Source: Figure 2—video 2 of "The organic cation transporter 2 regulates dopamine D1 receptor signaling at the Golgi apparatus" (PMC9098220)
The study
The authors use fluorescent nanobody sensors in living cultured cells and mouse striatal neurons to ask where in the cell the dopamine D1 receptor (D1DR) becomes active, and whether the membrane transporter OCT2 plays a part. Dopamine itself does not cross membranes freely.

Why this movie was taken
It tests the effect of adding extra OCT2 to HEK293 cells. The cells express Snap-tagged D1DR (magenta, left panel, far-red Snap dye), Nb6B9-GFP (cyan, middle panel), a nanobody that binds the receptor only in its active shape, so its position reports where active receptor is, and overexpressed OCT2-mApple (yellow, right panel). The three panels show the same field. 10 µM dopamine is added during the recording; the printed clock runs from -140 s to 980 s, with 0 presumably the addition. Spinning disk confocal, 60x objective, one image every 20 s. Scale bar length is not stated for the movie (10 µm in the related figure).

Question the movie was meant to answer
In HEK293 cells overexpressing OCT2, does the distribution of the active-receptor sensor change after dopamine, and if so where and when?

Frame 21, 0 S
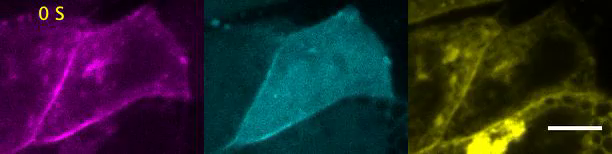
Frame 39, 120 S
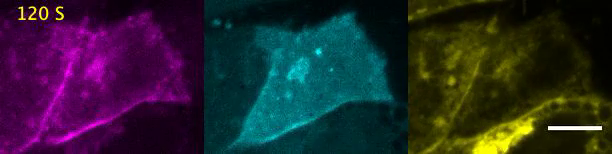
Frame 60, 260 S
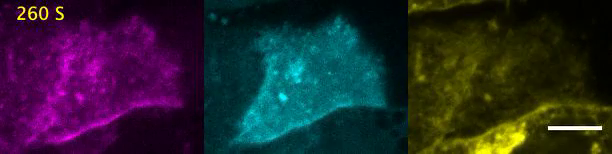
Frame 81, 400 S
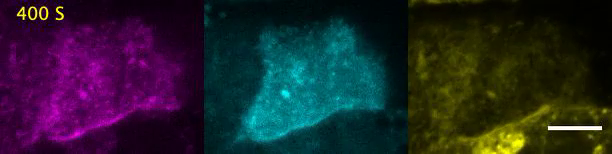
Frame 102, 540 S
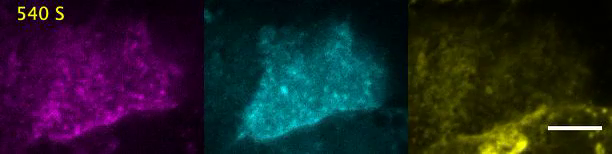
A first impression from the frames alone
One discrete organelle holds D1DR, OCT2 and active-receptor sensor together for about ten minutes. Seen: a faint OCT2 spot is already there before dopamine. After dopamine it becomes clearer (about 120-260 s) as Nb6B9 and D1DR brighten at the same place. It barely moves and stays compact until about 560-580 s, outlasting the sensor contrast of the main cluster. The OCT2 spot gains contrast while OCT2 elsewhere in the cell fades, so bleaching cannot explain the rise, although a focus change could. Inference: it may be a transporter-bearing compartment that takes up dopamine and sustains D1DR activity apart from the Golgi-like cluster, or a recycling or late endosome that gathers both proteins. If the lumen is acidic, a facilitative cation carrier might let dopamine accumulate there; this is speculation.

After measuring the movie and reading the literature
Small spot holds receptor, transporter and activity sensor
In one cell, one small spot that already held the dopamine receptor and the dopamine-carrying transporter before dopamine gained the active-receptor sensor within about a minute of dopamine, as the Golgi-like cluster did; its later brightening may be mostly the focus moving onto it, and does not show clearly longer-lasting activity.

This rests on one spot in one cell. No z-stack, organelle marker, inhibitor or second OCT2 movie is available, so cause and mechanism are untested.

The spot is real. Below the Golgi-like cluster, in a zone with little OCT2, a compact body contains D1DR and OCT2 before dopamine, with no sensor that stands out from noise. D1DR and OCT2 centres agree to about a pixel until 580 s. Colour leakage did not create it: the OCT2 spot is there before the sensor. Leakage could at most supply a quarter to a half of the later OCT2 signal.

Two changes follow. First, the sensor arrives. Sensor per receptor rises from 0.17±0.23 to 0.74±0.17 during 0-60 s, while mean D1DR goes only from 24 to 29. Focus would scale the channels together, so it does not easily explain this. The main cluster gains sensor over the same minute. The simplest reading is that receptors already there met dopamine.

Second, between about 60 and 300 s the spot brightens about threefold. D1DR and OCT2 do so nearly in proportion (slope 0.93) and later fall together. Meanwhile the nucleus fades from the section and the ventral surface comes into view. Most puncta dim while a few others brighten, as expected for structures at different heights. Focus drift or cell flattening is the likeliest cause. Against it, the spot does not narrow, frame-to-frame agreement is moderate (r 0.50), the OCT2/D1DR ratio was higher at -120 and -100 s, and the image began to change by 20 s, before the large rise. Real gathering of both proteins in an endosome remains possible.

The spot outlasts the cluster by eye, but the cluster loses its D1DR signal too (66 to 17). Sensor per receptor at 520-580 s is 1.39 and 1.15 in the fading cluster and 1.54±0.13 in the spot: similar, slightly higher in the spot, not evidence of a separate signal. The authors' normalised group curve keeps rising to 1,000 s. Acid-driven dopamine storage has no test here.

The paper shows this cell at 0 and 2 minutes, marking only membrane and cluster. It reports active D1DR on endosomes and OCT2 on Golgi membranes, and proposes that internal OCT2 feeds dopamine to the Golgi. None of the five other movies opened carries OCT2; HEK293 cells without added OCT2 show 0-3 sensor/D1DR spots per time point. Another report has uptake-2 dopamine reaching internal D5 receptors in an unknown organelle. What remains is a small, unreplicated extension of the paper's model.

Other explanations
1. Endosome or recycling compartment truly gathering D1DR and OCT2 after dopamine (about 0.2). For: large local rise at constant width; D1DR puncta increase; sensor per receptor drifts up late. Against: both proteins would have to arrive in a nearly fixed ratio just as the optical section changes, and both were there before.
2. Plasma-membrane fold or neighbour-cell contact seen end-on (about 0.1). For: both proteins are on the surface. Against: compact, well inside the outline; no membrane dye, so not tested.
3. Bleed-through as the main cause (about 0.03). It may add to late OCT2 signal, up to a quarter to a half as upper bound, but not to the pre-dopamine spot.
4. Acid-driven luminal dopamine store sustaining activity (about 0.02). Untested: no pH, dopamine or inhibitor data; sensor per receptor roughly follows the cluster.

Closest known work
PMC9098220 (source, opened) is nearest: activation of pre-existing internal D1DR with OCT2 present, and endosomal D1DR/Nb6B9. What is left as new: one separate, compact body with OCT2 and D1DR together before dopamine. It cites Kotowski 2011 (endosomal D1DR) and Gasser 2017/2021 (OCT3 on internal membranes), neither opened.
PMC11543475 (opened, passages only): dopamine enters by uptake-2 and acts on intracellular D5 receptors, organelle stated as unknown.
PMC9288959 (search abstract only): OCT3 and intracellular beta1AR at the sarcoplasmic reticulum.
PMC6726460 (search abstract only): Golgi beta1AR in cardiac myocytes.
Eight searches found no report of OCT2 and active D1DR in one endosome-like body; that is a limited search.

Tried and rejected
Noise: rejected by random positions. Bleed-through: rejected as origin, not as a partial contributor to late OCT2 signal. Repeated frames: one image per time point used. Bleaching: cannot raise a signal. Sustained activity beyond the cluster: not supported after dividing by D1DR, though the spot's ratio is slightly higher late. Narrowing expected from refocusing: not found, so focus is likely but unproved. Values after 600 s not used: tracker unreliable. Automatic spot counts in other movies are a rough guide.

